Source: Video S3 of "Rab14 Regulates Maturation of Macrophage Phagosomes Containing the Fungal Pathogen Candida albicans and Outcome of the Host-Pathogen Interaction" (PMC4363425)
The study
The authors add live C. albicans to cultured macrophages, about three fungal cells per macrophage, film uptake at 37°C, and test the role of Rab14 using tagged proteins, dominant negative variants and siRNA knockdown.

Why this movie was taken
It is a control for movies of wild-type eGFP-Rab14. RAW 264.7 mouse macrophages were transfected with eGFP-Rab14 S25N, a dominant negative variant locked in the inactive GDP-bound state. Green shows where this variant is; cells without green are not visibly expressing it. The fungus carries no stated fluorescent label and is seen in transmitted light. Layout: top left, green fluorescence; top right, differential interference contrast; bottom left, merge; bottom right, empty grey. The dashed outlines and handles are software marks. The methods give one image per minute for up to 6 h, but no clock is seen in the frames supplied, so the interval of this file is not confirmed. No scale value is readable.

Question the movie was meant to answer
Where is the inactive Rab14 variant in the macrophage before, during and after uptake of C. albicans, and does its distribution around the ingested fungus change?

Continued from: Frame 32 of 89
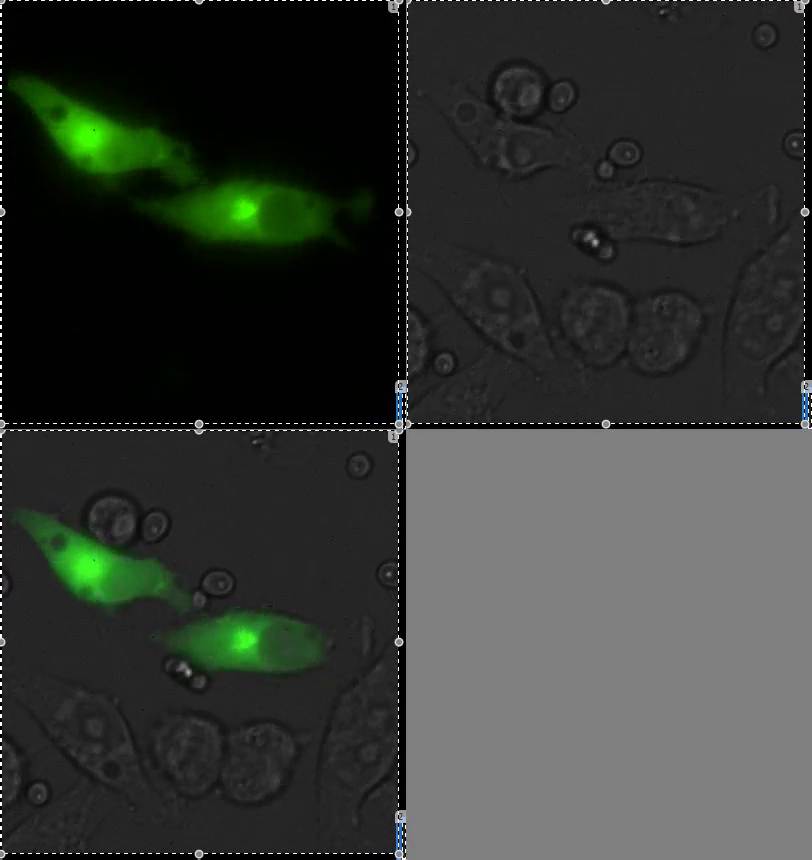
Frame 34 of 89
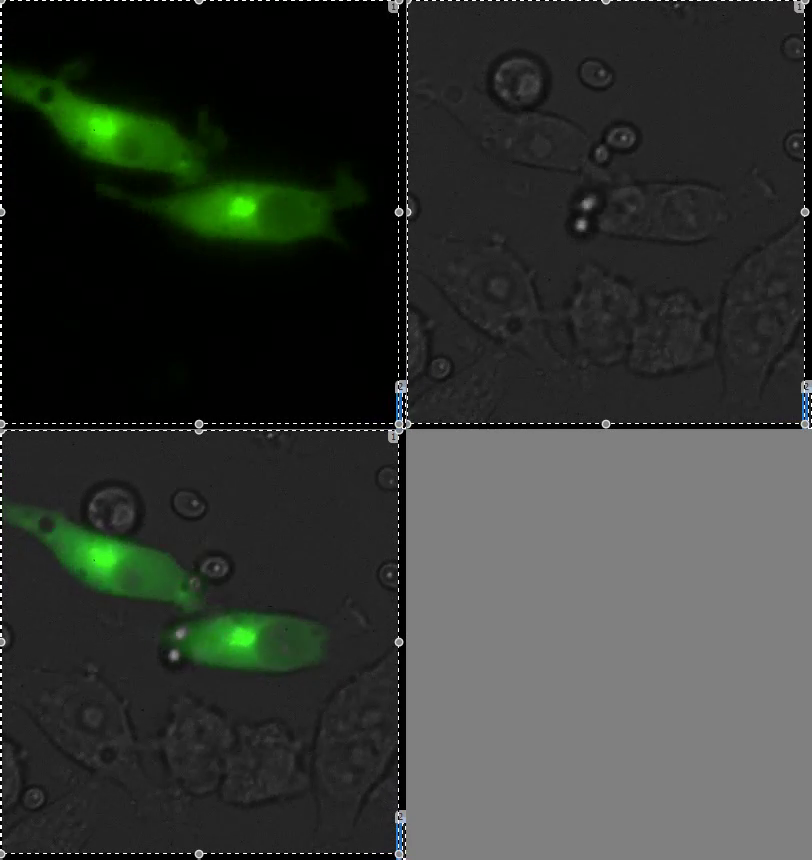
The upper macrophage is trying again to capture the budding yeast. Its advancing front spreads, and the bud comes to overlap its labelled edge, while a thin, ragged process rises beside and partly over the mother. These paired extensions could be early cup arms, probably built by branched actin, but ordinary ruffling looks similar and no closed cup forms. Its rear stretches into a longer process around the persistent vacuole. The round area near the tip at frame 32 is no longer distinct, so it may have been a gap between ruffles.

eGFP-Rab14 S25N stays dim in the process. A small brighter spot beside the bud could be folded membrane, and it does not form a ring. Both juxtanuclear pools remain.

The lower macrophage lengthens a thin front process as the refractile cluster moves up to overlap its front. Contact has probably resumed, though the fungi could lie above the cell.

The unlabelled daughters lose their smooth, round outlines and ruffle, consistent with re-adhesion and spreading after mitosis.

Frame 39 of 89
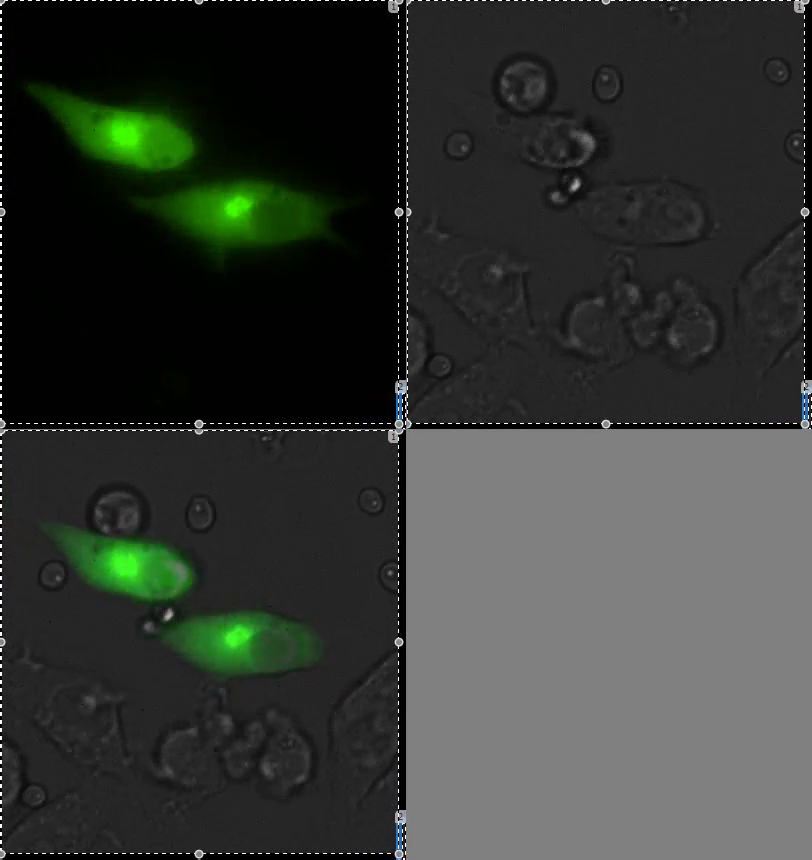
The upper macrophage may have made its first real uptake. Its front fans out beside the budding yeast, then draws in as the fungus becomes brightly refractile and overlaps it. By the end the cell is compact and blunt-ended, no separate budding yeast remains at its margin, and a bright crescent lies within its front outline. Engulfment followed by contraction would explain this, but so would a yeast on top of the cell, since no clear yeast-shaped gap interrupts the fluorescence.

eGFP-Rab14 S25N forms no ring there, and the juxtanuclear pool remains. The front is brighter overall, probably because the cell has thickened. The rear process retracts and its large vacuole is no longer distinct, perhaps having shrunk or left focus.

The lower macrophage shortens its front process and puts out a small one below, while the refractile cluster sits by its tip.

The daughters round up and produce large bulges between them, so they are blebbing rather than spreading steadily as I suggested; late cytokinesis or stress could cause this.

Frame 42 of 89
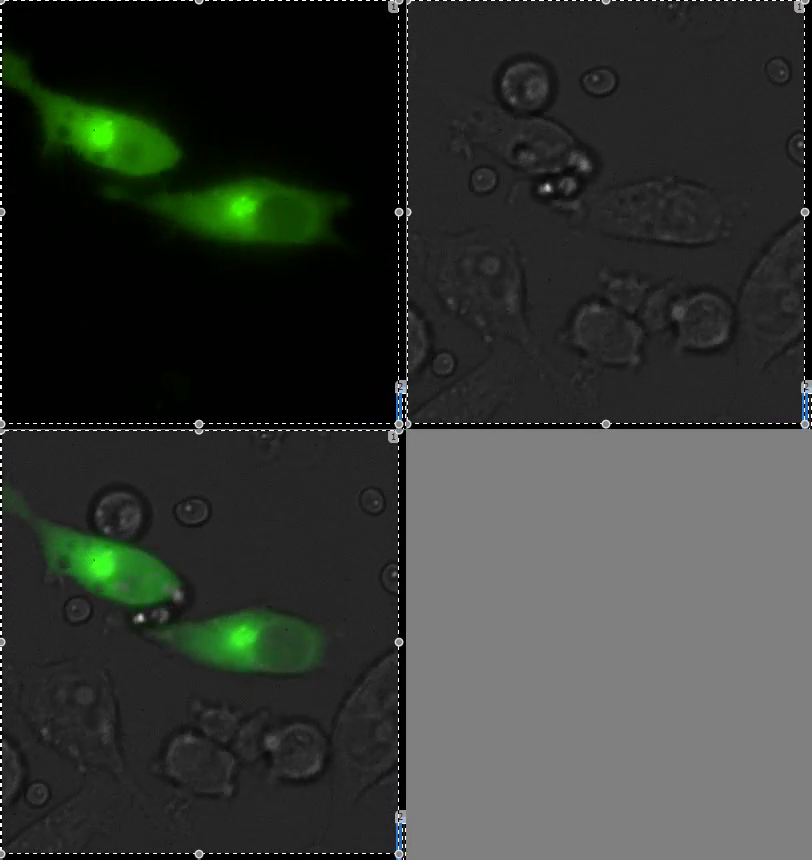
The apparent uptake by the upper macrophage remains unproven. The bright crescent at its front breaks up over the next frames: faint, out-of-focus bodies stay within the cell outline, while brighter refractile fungi line up along its margin. No yeast-shaped gap opens in the fluorescence, so the budding yeast more likely lay over or against the cell than inside it. The cell then reverses polarity: its rear ruffles and extends a long process, probably through new actin assembly, while the body and juxtanuclear pool shift away from its partner.

The lower macrophage reaches out again. Its tapered front extends a thin process with a widened tip past the refractile cluster, close under its partner. This could be another capture attempt, but the tip forms no cup.

eGFP-Rab14 S25N fills both extensions diffusely, with no rim at the fungi. Small compartments in the upper cell exclude it and are probably vacuoles, since none clearly holds a yeast.

The daughters' large bulges shrink and their outlines smooth, consistent with bleb retraction as cortical actomyosin reassembles.

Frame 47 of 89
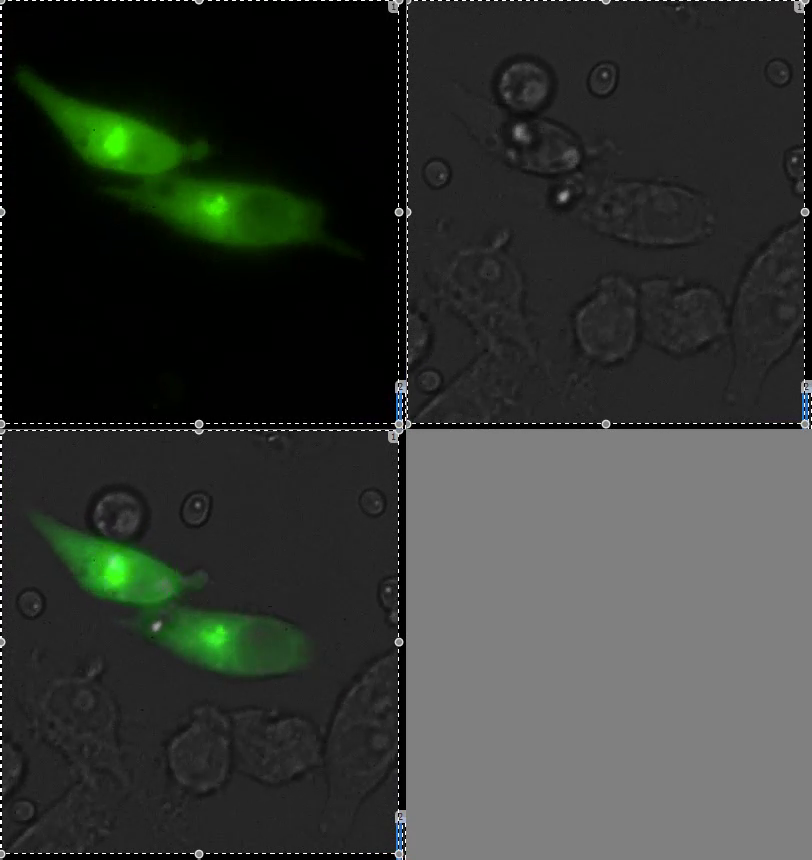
The upper macrophage now gives the best evidence of uptake so far. One refractile fungus at its front margin enters the cell outline, then moves rearward step by step to the juxtanuclear patch, while a second now lies within the front outline. The directed path fits a phagosome carried toward the microtubule-organizing centre, probably by dynein, though retrograde flow of a yeast bound to the upper surface could look similar.

eGFP-Rab14 S25N shows neither a rim nor a clear yeast-shaped gap at either body, but the intense patch would hide both around the first.

The lower macrophage advances toward its partner and trails a thin rear tail. Dim arms of its front flank another fungus beside a small dark notch, possibly an early cup, without visible enrichment.

The upper cell's long rear process loses its ruffles and shortens to a taper while its front buds a small knob, so its polarity reversal was brief. The daughters lose their intervening bulges and lie closely apposed.

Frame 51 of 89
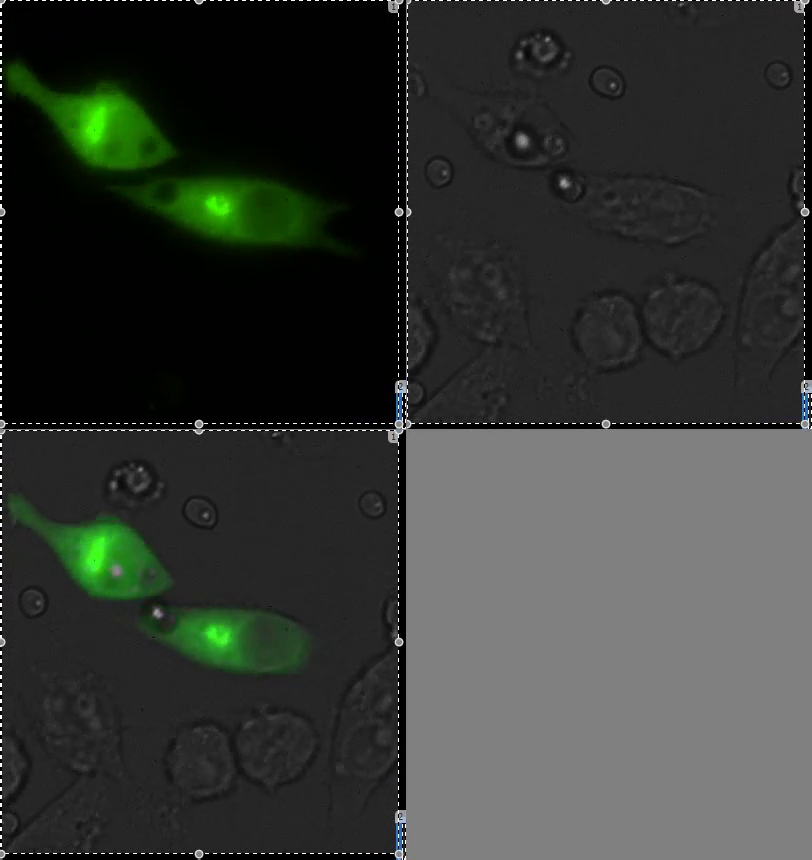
Both expressing macrophages now appear to contain *C. albicans*. In the lower cell, the small notch at the front becomes a sharp round gap in eGFP-Rab14 S25N, enclosed by labelled cytoplasm and largely coinciding with a yeast. This supports cup closure around the fungus, although a deep, still-open cup remains possible. In the upper cell, a similar gap sharpens near the tip around a yeast-like body.

Neither gap has a brighter rim, so inactive Rab14 shows no detectable recruitment at these probable phagosomes. The juxtanuclear pools persist: the upper one narrows into a bar and the lower looks notched, consistent with clustered membranes.

The upper cell's refractile body now lies forward of its pool, over only a faint gap, so the steady inward transport proposed at frame 47 is less secure.

Beside the upper cell, the round unlabelled neighbour abruptly blebs and shrinks to a beaded remnant, probably apoptotic-like death. The daughters round up and separate more clearly.

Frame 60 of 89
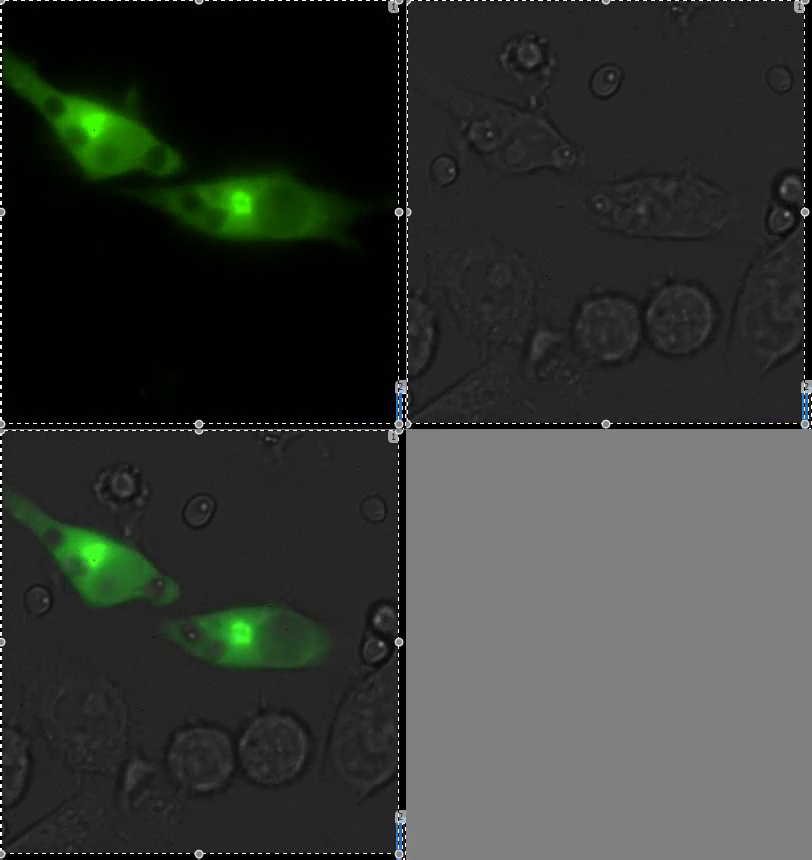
Both expressing macrophages now hold several probable phagosomes. In the lower cell, the front gap stays enclosed around a yeast-like body as the cell edge extends past it, favouring a sealed compartment over an open cup. At frame 54 the refractile fungus just outside vanishes, and a second, shallower gap opens between the first and the juxtanuclear pool. Each gap then holds a round outline, so both fungi have probably been drawn in, although which one occupies which gap cannot be followed.

The upper cell briefly fans a ruffle beyond its tip phagosome, probably by actin assembly, then withdraws it. Its refractile body slips to the rear flank before reappearing within the outline over a new gap. At frame 51 that fungus was therefore probably on the surface; it now looks ingested. Another sharp gap enters the rear process, with a faint small round outline inside.

eGFP-Rab14 S25N borders every gap without a brighter ring, so no recruitment is detectable. The lower pool becomes more compact but stays juxtanuclear, and no hyphae are visible. The daughters remain rounded, without obvious respreading.

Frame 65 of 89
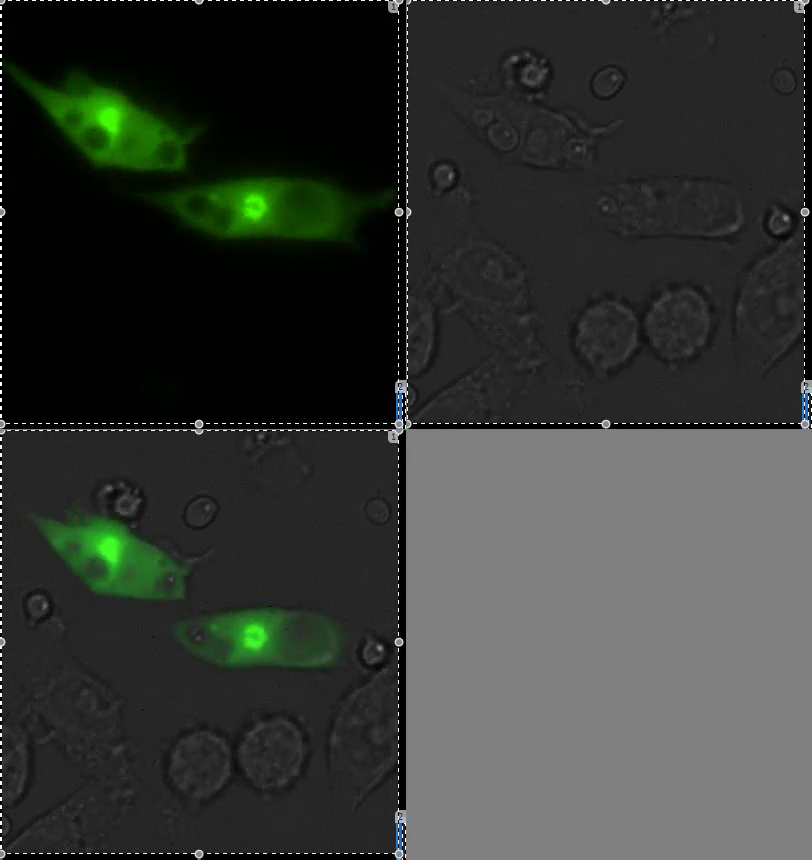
The upper macrophage now appears to hold three ingested fungi rather than a mixture of fungi and vacuoles. Its middle gap in eGFP-Rab14 S25N becomes larger and sharper around an oval, yeast-like body, and the rear gap moves in beside it around a smaller round outline, possibly a bud or a vacuole. The tip phagosome persists. None gains a rim brighter than the cytoplasm.

The same cell extends and withdraws a lower corner, then sends a ruffle to the beaded dead neighbour, which shifts against it. This could be an attempt to clear the corpse, but no cup encloses it.

In the lower macrophage, the juxtanuclear pool shows clearly as a small ring with a dim centre. No yeast lies inside, so this is probably Golgi or recycling membrane around the centrosome, not phagosomal recruitment. Its front phagosome stays enclosed and unrimmed. The second gap stays shallow, but a round outline persists inside it, so cytoplasm above or below a smaller or deeper fungus probably fills in the signal. No hyphae are visible.

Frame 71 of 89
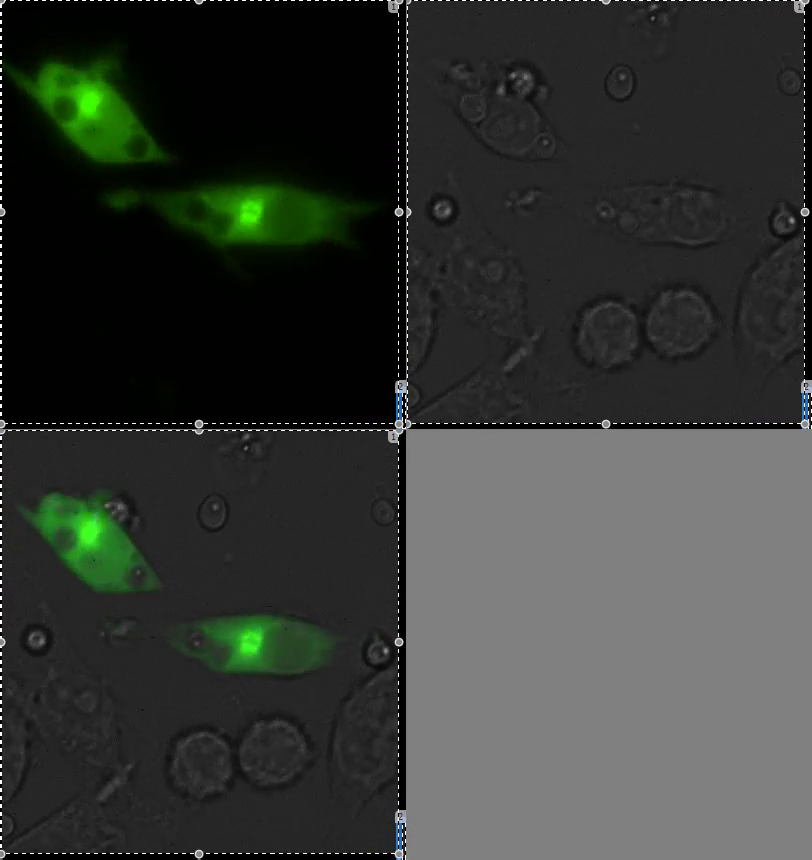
Both expressing macrophages keep their probable phagosomes while their edges go on sampling the surroundings. In the lower cell, the second gap in eGFP-Rab14 S25N stays beside the front phagosome around a clear round outline, which supports a second ingested fungus. Neither gap gains a rim, although a small brighter spot sits in the cytoplasm beside them at frames 66–68. It could be a vesicle or tubule, or a ridge of cytoplasm between the two compartments. The pool keeps its lobed form around a dim centre, consistent with clustered membranes.

The upper cell quickly extends and withdraws a lower corner that nears its partner's thin process. A ruffled knob then grows at that process's tip; it is probably the lower cell's own actin-driven ruffle, though a fragment left by the upper cell is possible. The upper cell's rear ruffles strongly beside the dead neighbour, without evident engulfment. Its tip and larger rear phagosomes persist unrimmed, while the smaller gap fades as the rear ruffles and is only faintly visible again by frame 71.

A rod-like structure appears among unlabelled macrophages, probably a ruffle seen edge-on; a short hypha cannot be excluded.

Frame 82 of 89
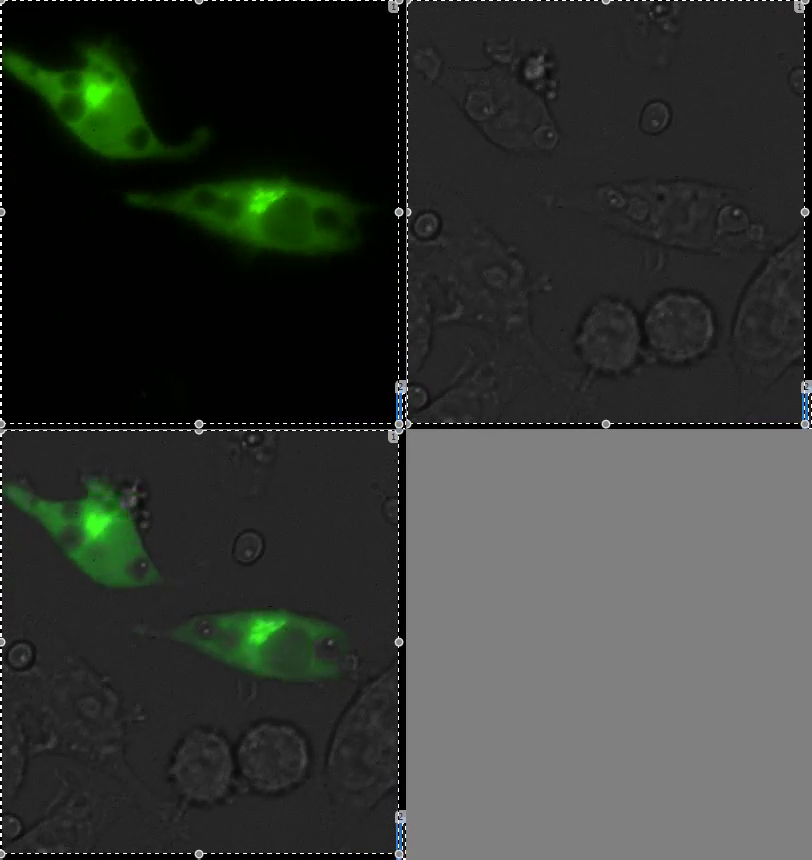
The lower macrophage now captures another yeast, at the end opposite its existing phagosomes, giving the clearest cup-to-enclosure sequence so far. The fungus first sits against that end as its forked processes give way to a broader margin. An open notch forms around it at frames 76–78, then becomes by 81 a round gap in eGFP-Rab14 S25N coinciding with the yeast and bordered by labelled cytoplasm. Actin-driven arms probably closed around it, though sealing is not proven. A small body remains outside, perhaps a bud or a second fungus.

Neither the notch nor the gap gains a bright rim, so inactive Rab14 shows no detectable recruitment during this probable uptake. The older phagosomes also lack a ring, although a discrete bright spot lies between the two in the lower cell, probably a vesicle or tubule. That cell's pool stretches into a streaked wedge beside the nucleus, as clustered membranes would if reshaped or brought into better focus.

The dead neighbour slides onto the upper cell at frames 74–79 and then back to its edge. No fluorescence gap matches it, so it probably lay on top and was not engulfed. The upper cell extends a hooked process. The gap around its smaller round body sharpens again, and another near the pool holds no visible body and is probably a vacuole. The rod-like structure seen at frame 71 disappears, favouring a ruffle over a hypha.

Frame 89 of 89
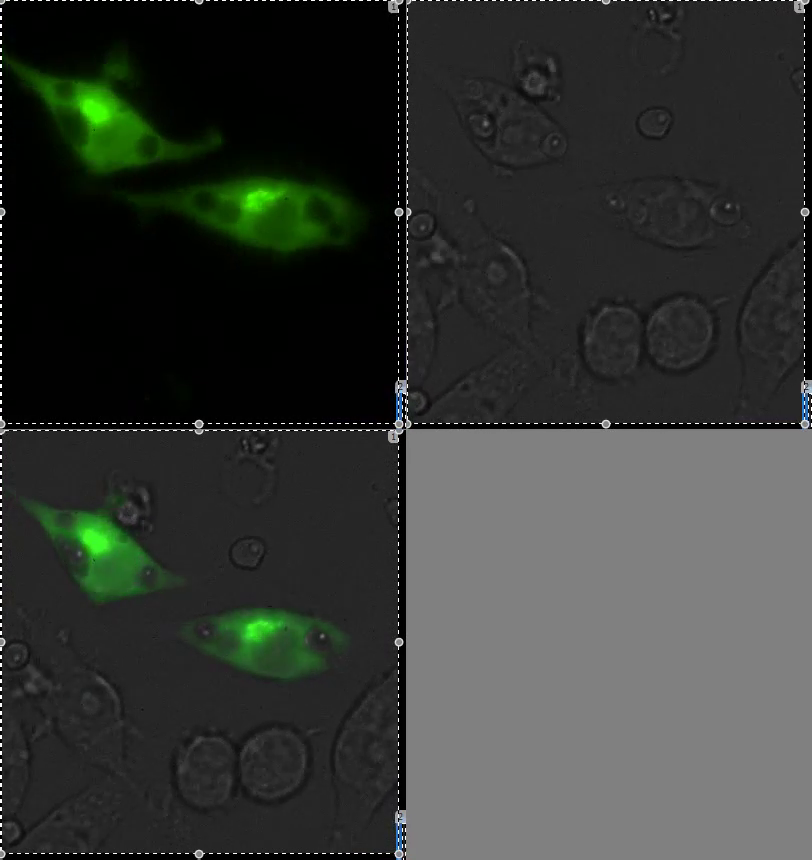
The lower macrophage keeps its newly captured yeast and probably finishes drawing in the small body beside it. A second, smaller gap in eGFP-Rab14 S25N appears next to the yeast-filled one as the cell margin extends around it. That body may be an attached bud, though sealing remains unproven. Neither gap gains a bright rim.

In the upper cell, the gap around the larger rear yeast abruptly widens at frame 83, then stretches along the flank beyond the yeast, which looks dark-edged and out of focus. The phagosome may have swollen, perhaps by fusing with a vacuole, or the flank around it may have thinned. No bright rim forms there or at the other phagosomes. The same cell withdraws its ruffle from the dead neighbour, then extends a knob toward the corpse again, while a lower corner briefly protrudes and retracts. These movements are probably actin-driven sampling, with no clear engulfment.

Across the movie, inactive Rab14 stays cytosolic with a persistent juxtanuclear pool, and probable uptake causes no visible redistribution to phagosomes. Wild-type eGFP-Rab14 does form rings around ingested fungi in the companion movies, which supports a need for GTP loading. Brief or weak recruitment could still be missed against the bright cytoplasm. No hyphae are evident in the labelled cells.

